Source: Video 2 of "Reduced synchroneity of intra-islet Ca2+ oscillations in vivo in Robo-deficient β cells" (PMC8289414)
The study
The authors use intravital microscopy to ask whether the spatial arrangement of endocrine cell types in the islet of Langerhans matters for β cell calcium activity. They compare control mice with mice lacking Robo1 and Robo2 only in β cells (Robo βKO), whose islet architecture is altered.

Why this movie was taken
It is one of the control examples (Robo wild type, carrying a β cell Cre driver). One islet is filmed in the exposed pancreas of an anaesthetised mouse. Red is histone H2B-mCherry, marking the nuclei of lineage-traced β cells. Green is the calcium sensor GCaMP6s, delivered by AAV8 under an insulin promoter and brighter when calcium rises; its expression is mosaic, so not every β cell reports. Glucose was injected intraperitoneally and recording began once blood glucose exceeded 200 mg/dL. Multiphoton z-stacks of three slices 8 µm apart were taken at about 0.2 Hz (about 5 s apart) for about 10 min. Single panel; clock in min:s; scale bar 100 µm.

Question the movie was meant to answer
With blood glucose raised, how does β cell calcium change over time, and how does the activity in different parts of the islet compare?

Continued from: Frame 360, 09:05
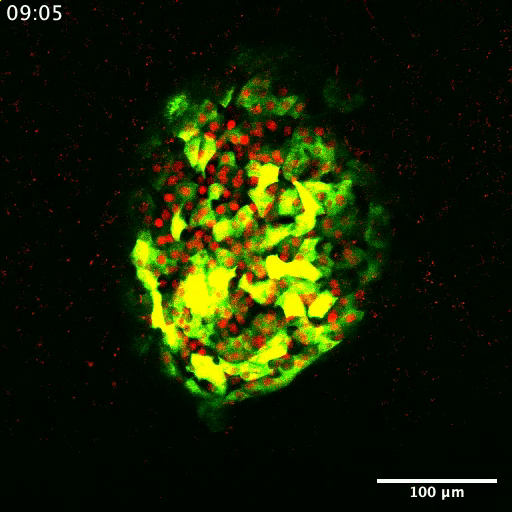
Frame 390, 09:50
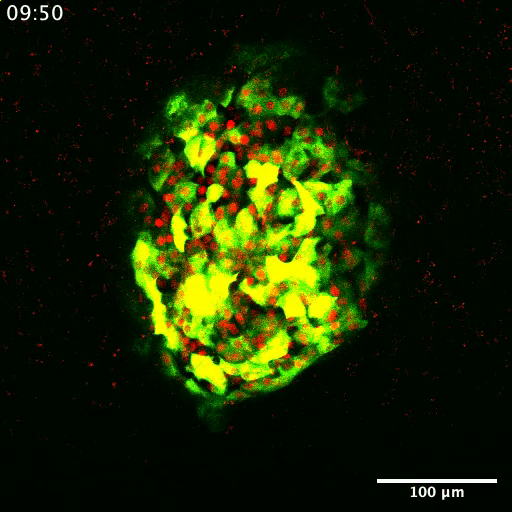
The lower islet's β cells are easing onto a second high plateau, about two minutes after that rise began, while the upper cells are still catching up. GCaMP6s changes little from 09:10 to 09:45 in the lower core, lower pole and far flank. Over the 40 s from 09:05 it gains roughly 40% in the upper flank and in the nucleus-rich zone around the isolated bright cell, then slows. Upper-core H2B-mCherry nuclei largely match their 09:05 pattern at 09:40, so this gain is real.

Calcium entry through voltage-gated channels is probably again nearly balanced by pump removal in the lower islet, with K-ATP channels mostly closed and coupled cells still firing. The upper cells reach that balance later, repeating the staggered build of the first cycle.

The isolated bright cell fills out gradually through 09:40, as it did in the first pulse, so it is following late. At 09:50 mid-core nuclei rearrange and that cell lengthens abruptly; movement in depth probably explains this last jump and much of the fuller core signal. No region has begun a convincing fall, so the second pulse's duration and the regularity of the rhythm remain unknown.

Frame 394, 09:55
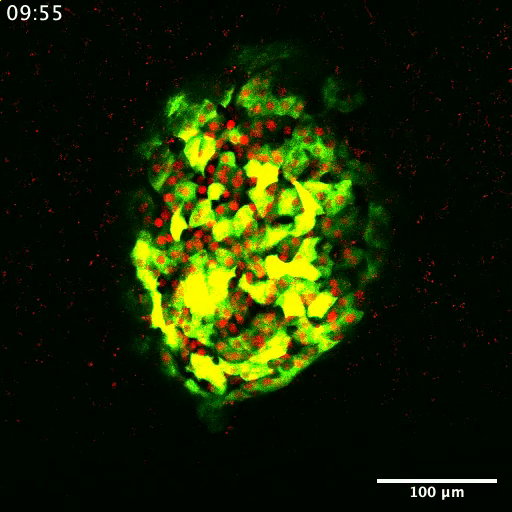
The islet's β cells are holding the second calcium plateau, with no shared fall about two and a half minutes after this rise began. GCaMP6s stays high in the upper flank, upper core, lower-core patch, elongated marginal cell and lower pole. In the mid-core, H2B-mCherry nuclei rearrange again, dark gaps reopen and the isolated bright cell shortens. This supports the 09:50 reading that tissue moved in depth, so these last local changes say little about calcium; the isolated cell nevertheless remains fuller than it was at 09:05.

Voltage-gated entry is probably still balanced by pump removal, as coupled cells keep firing with most K-ATP channels closed.

So far, the recording shows one long pulse, a trough and a second rise shared by every region that reports, but staggered, with the upper flank and the zone beside the core running tens of seconds behind the lower islet each time. That fits an electrically coupled islet with slow, probably metabolic, pacing that is not perfectly in phase throughout. Mosaic sensor, saturation and 5 s sampling prevent ranking regions by amplitude or naming single leader cells. Without a second fall, a regular rhythm cannot be established.

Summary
This control islet behaves as a coordinated but not perfectly simultaneous β cell network, passing through one long calcium pulse and most of a second rise. From other work, glucose metabolism closes K-ATP channels, depolarisation admits calcium, and connexin 36 junctions align neighbours. GCaMP6s is low at 00:00, begins to rise by 00:10, and climbs without a plateau to a peak at about 02:40-02:55. The lower islet and far flank rise first; the upper flank and the nucleus-rich zone beside the core follow tens of seconds later. Calcium eases from about 03:00, steps down at 04:40-04:45, mostly in the lower half, and falls across nearly the whole islet within one sampling step at 05:15. It stays near its low from about 06:30 to 07:20. A second rise begins near 07:30, repeats the same regional order, and is still high at 09:55. The slow pace probably reflects metabolic oscillation opening and closing K-ATP channels, while pumps clear calcium during the falls. Bleaching cannot explain the fall, because signal returns in the same cells.

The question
Partly answered. With glucose raised, β cell calcium changes as slow, islet-wide pulses about seven and a half minutes apart. Every reporting region shares them, so activity is coordinated. Timing is graded: most regions pass half of their first rise between about 00:40 and 01:50, the lower core at about 00:58, the upper flank at 01:24 and the nucleus-rich zone at 01:36. The fall is tighter, but again the lower islet leads. In another control islet from this study (Video 1), pulses come about every three minutes and nearly all regions rise within one 10 s sample, so control islets differ in pace and tightness. Only one full cycle was recorded here, so regularity is unproven. Mosaic sensor, saturation, movement in depth and 5 s sampling prevent ranking amplitudes or naming leader cells. Without Robo βKO islets, this movie cannot show that architecture causes the synchrony.

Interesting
1. The nucleus-rich zone and upper flank trail the lower islet in both rises, the zone by about 45 s and then 30 s behind the lower pole. The lag does not depend on how bright a region becomes, and electrical waves in other islets cross within seconds (PMC3855743), so weak sensor or simple wave travel are poor explanations. A phase shift in metabolism, as described for slow oscillations in slices (PMC8021717), weaker coupling or uneven blood supply are possible. High confidence in the lag, low in its cause. Test: NADH or ATP imaging with calcium over several cycles, with and without gap junction block.

2. One intensely bright cell beside the core follows both pulses, but late and slowly. Its bright area grows about threefold to a peak near 03:00, shrinks until about 08:00, and grows again, while the nuclei around it largely stay in place. It may buffer calcium with heavy sensor, clear calcium slowly, or be weakly coupled. High confidence that it responds, low in the cause. Test: lower detector gain, calcium lifetime imaging, and dye transfer or photobleaching recovery to check coupling.

3. The pulse ends in steps. Brief dips at 04:15 and 04:45 hit the lower half harder and partly recover, before the shared drop at 05:15. These may be failing electrical bursts, visible only when they become sparse. Moderate confidence, because 5 s sampling undersamples them. Test: voltage imaging or faster calcium imaging through the end of a pulse.

